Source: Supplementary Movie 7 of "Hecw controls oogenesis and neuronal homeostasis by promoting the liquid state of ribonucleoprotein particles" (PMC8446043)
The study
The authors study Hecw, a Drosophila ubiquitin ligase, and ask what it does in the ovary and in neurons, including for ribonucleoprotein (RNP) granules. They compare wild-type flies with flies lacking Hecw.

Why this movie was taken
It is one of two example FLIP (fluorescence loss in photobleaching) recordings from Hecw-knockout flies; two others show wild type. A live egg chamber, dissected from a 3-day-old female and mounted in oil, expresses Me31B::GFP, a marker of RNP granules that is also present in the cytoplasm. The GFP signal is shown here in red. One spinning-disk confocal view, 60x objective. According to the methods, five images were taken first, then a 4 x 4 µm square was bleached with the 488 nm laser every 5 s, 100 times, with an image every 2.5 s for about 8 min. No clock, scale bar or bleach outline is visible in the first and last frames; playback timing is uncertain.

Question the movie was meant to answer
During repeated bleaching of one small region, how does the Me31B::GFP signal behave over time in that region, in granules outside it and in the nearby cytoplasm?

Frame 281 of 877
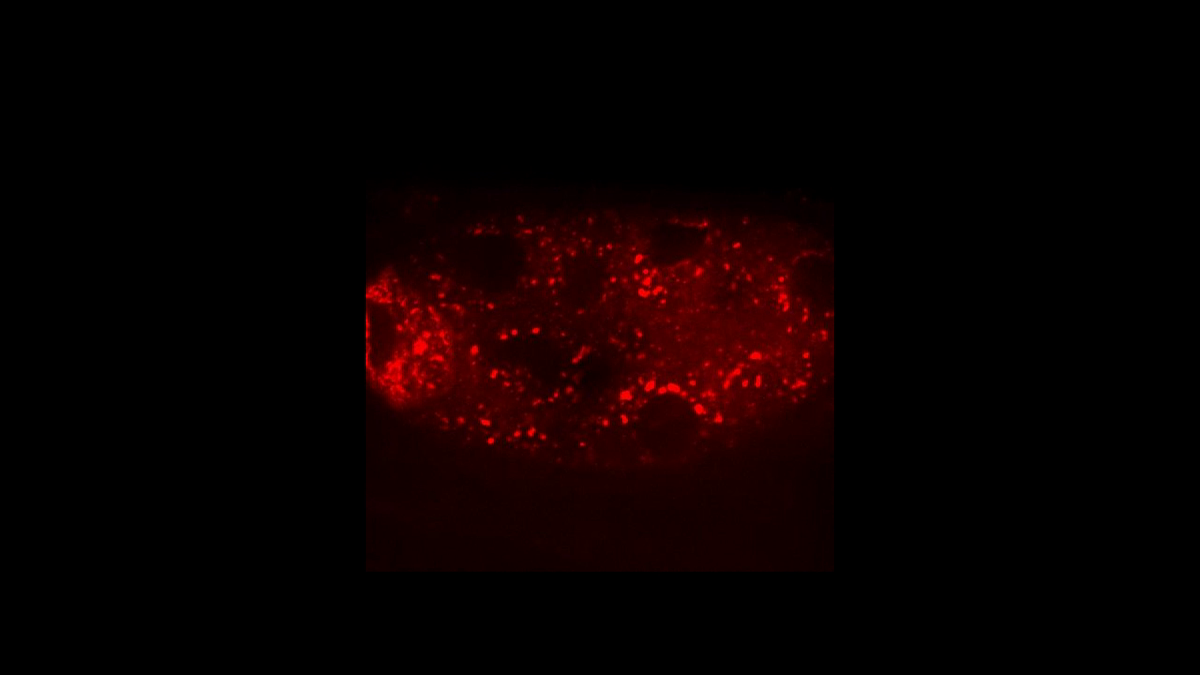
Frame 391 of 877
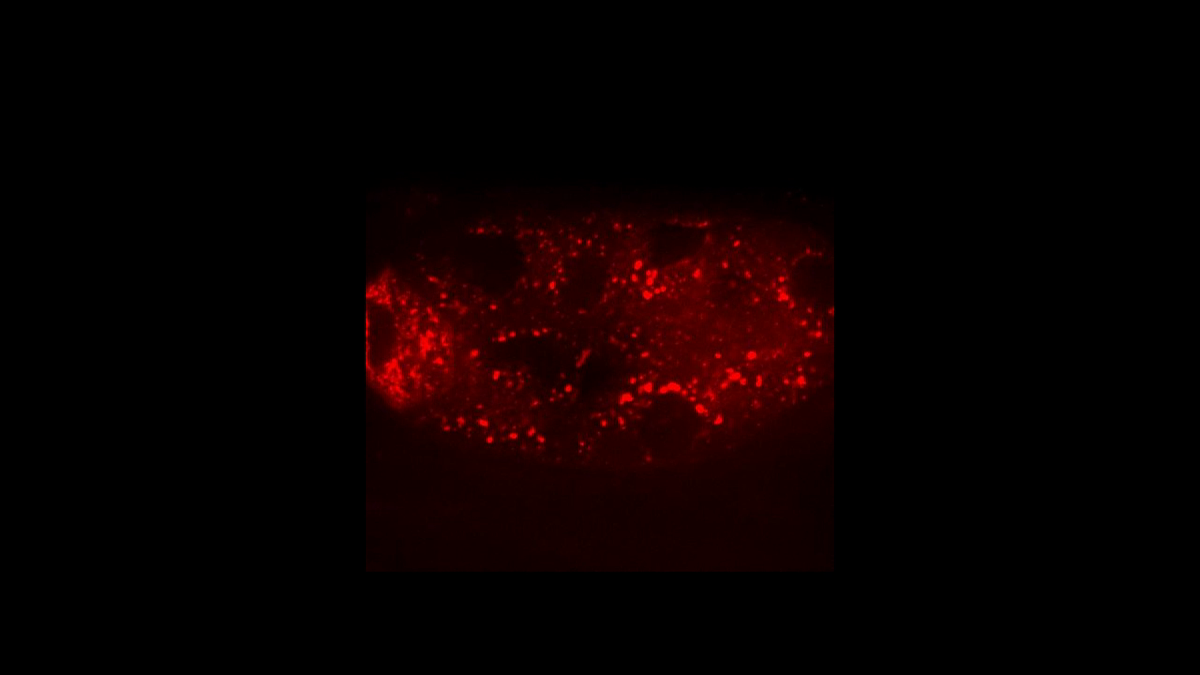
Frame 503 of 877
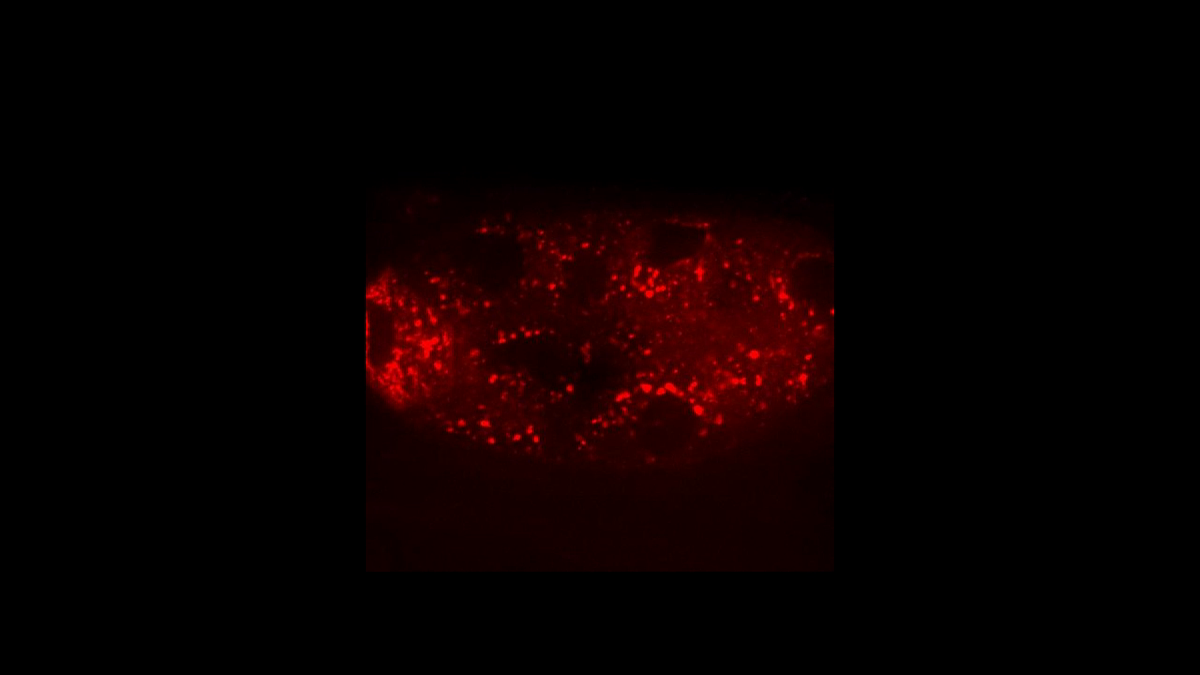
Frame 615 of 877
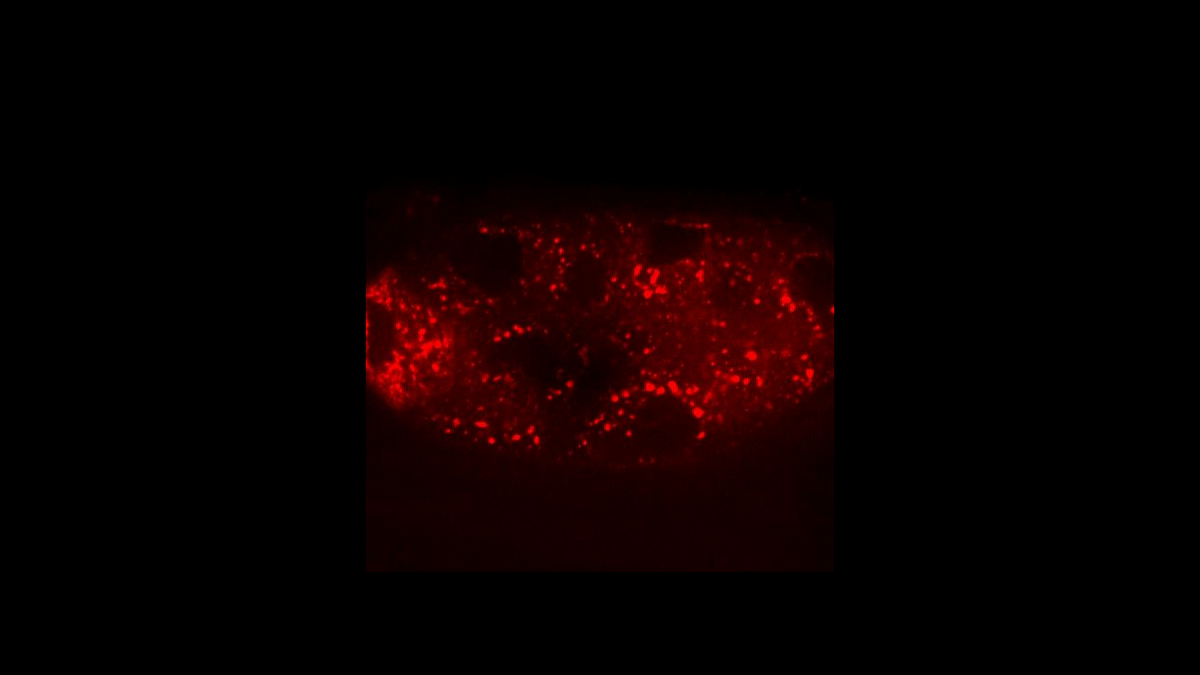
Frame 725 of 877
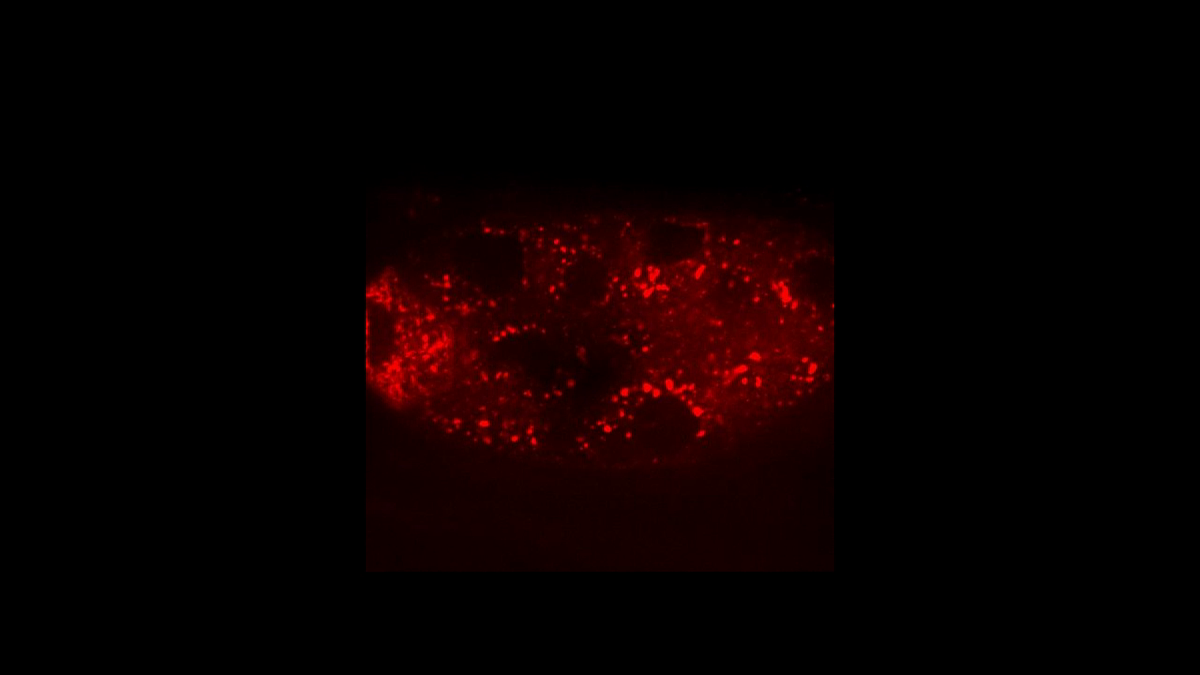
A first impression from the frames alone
A string of puncta condenses into a rod, then loses label along its whole length while keeping its outline; a neighbouring granule largely does not. Frames show separate puncta joining into a compact rod by about frames 200-281. The rod dims gradually from about frame 281, still rod-shaped at frames 350-425, then loosens into a faint zigzag that is still traceable at frame 875. The earlier notes put its loss at about 85%. The compact neighbour on the other side of the same sink dims late and partly recovers. Inference: the rod may keep a scaffold (RNA or partner proteins) while its Me31B leaves, so Me31B would not be what holds the shape. Two classes of granule, fast-exchanging and retaining, could then coexist in one cytoplasm. Newly joined small granules may also exchange faster than old perinuclear ones. Stray bleaching at the patch edge is a strong alternative, because the rod is the body closest to the laser.

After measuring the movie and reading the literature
Rod beside the laser fades, probably stray light
One rod-shaped protein-RNA granule beside the bleached square loses about two-thirds to three-quarters of its label, but it flickers with the laser pulses, shortens, and fades more on the side facing the laser, much as other granules at that distance fade, so it is no evidence for a label-free scaffold or a special class of granule.

The test that would settle the cause, bleaching fixed tissue the same way, cannot be run on these files. What follows separates what is seen from what is inferred.

In this Hecw-knockout egg chamber one small square was bleached repeatedly. The first reader saw puncta form a rod that lost its label while keeping its shape, beside a granule that did not, and proposed a lasting scaffold or two granule classes.

The rod is real, one in one movie; none of three other recordings shows another beside the patch. Part of it was there before bleaching, and joining was largely done by frames 89-133. It lost 63-75% of its signal. The compact neighbour lost little. Distant cells and the oocyte stayed constant.

The claim that the outline persists fails. At a threshold relative to its own peak, the rod shortens from about 27 to 15 px with unchanged width. The laser-facing half began about 1.2 times brighter than the far half and ended about 0.8 times as bright, one of the first reader's own refuting results.

Its other refuter, loss stepping with each pulse, is met only in part. The rod drops 17% over intervals with a pulse and regains 15% over those without; the neighbour drops and regains 9%. The rod's near half responds more, 20% against 14%. In 4 of 4 FLIP recordings granules near the patch flicker, and beyond 100 px the change is about 2% or less. I infer reversible GFP darkening by light outside the square, because a granule keeping its label in dark cytoplasm could hardly refill 9% in 2.5 s. GFP switching is a documented FRAP artefact.

Several results do not fit. The flicker grows with time. It is not proportional to permanent loss. The rod's loss rate changes threefold at nearly the same distance. Some nearby tracks brighten. The first pulse alone gave no clear drop in granules at the rod's distance. Permanent stray bleaching was therefore not isolated, and ordinary exchange remains a serious rival.

The rod is not clearly exceptional for its position. Tracks within 25 px fade by about 1.4-1.7% per pulse in both knockout movies (3 each) and those at 25-35 px by 0.8-1.0% (8 and 10). The paper plots decay against inverse squared distance and finds no size effect. Independent FRAP work finds little Me31B exchange in P bodies, and P-body classes are already described on other grounds.

The fading is best read as probably mostly stray exposure with some exchange. It is no evidence for a Me31B-free scaffold. It does not overturn the paper's distance-matched genotype comparison, but shows why fixed-tissue bleaching would be useful.

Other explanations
(1) Ordinary exchange with depleted cytoplasm, faster near the sink (the paper's reading): ~33% as main cause. For: background falls 52 to 24 around the rod; permanent loss does not track the flicker. Against: the neighbour's background falls equally (53 to 20) with little loss; exchange does not explain the rebound.
(2) Me31B leaves a persisting scaffold, or fast and retaining classes: ~5%. For: rod and neighbour differ strongly though ~6 px apart in mean distance. Against: the rod shortens and fades from the near side; no second label; one pair only.
(3) Drift out of focus or dispersal: ~7% as main cause. For: it bends and loosens after about frame 450, when loss is fastest. Against: width stays 8-9 px. No z-stack, so a contribution remains possible.
(4) Imaging bleach, display drift or repeated frames: excluded as main cause. Distant cell median 79 to 81, oocyte 102 to 101; repeats removed.

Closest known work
Nearest: PMC8446043 (source, opened): distance-dependent granule loss in the same experiments, read as exchange. Nearest for the artefact: PMC4169462 (opened at keyword passages): GFP photoswitching gives a false fast recovery in FRAP; differs in that here granules outside the target flicker in FLIP. What is left as new is only that description in these four movies; whether others have reported it for FLIP was not settled by the searches.
PMC3557157 (opened at keyword passages): FLIP simulations with faster loss near the bleached zone and FLIP on moving eGFP aggregates; no reversible flicker in those passages.
PMC8555633 (opened at keyword passages): Me31B P bodies show limited or no whole-body FRAP recovery; FRAP, mainly mature oocytes.
PMC11772875 (opened at keyword passages): two nurse-cell P-body classes by ER-exit-site association, differing in size and mobility, not in label exchange.
PMC3318116: not in the open collection, not read.

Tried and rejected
Whole-region flicker was not enough, because cytoplasm and haze alternate too, so ring-subtracted and difference-of-Gaussian granule measures were used. First-pulse granule drops did not show clear stray bleaching (main 0.98 at 20-28 px, n=6; Movie 6 0.92, n=7). Exchange as the sole cause of the flicker was rejected by the neighbour's rebound with little net loss. Irreversible stair-step loss could not be separated from slow exchange. Size and age of granules were not tested.

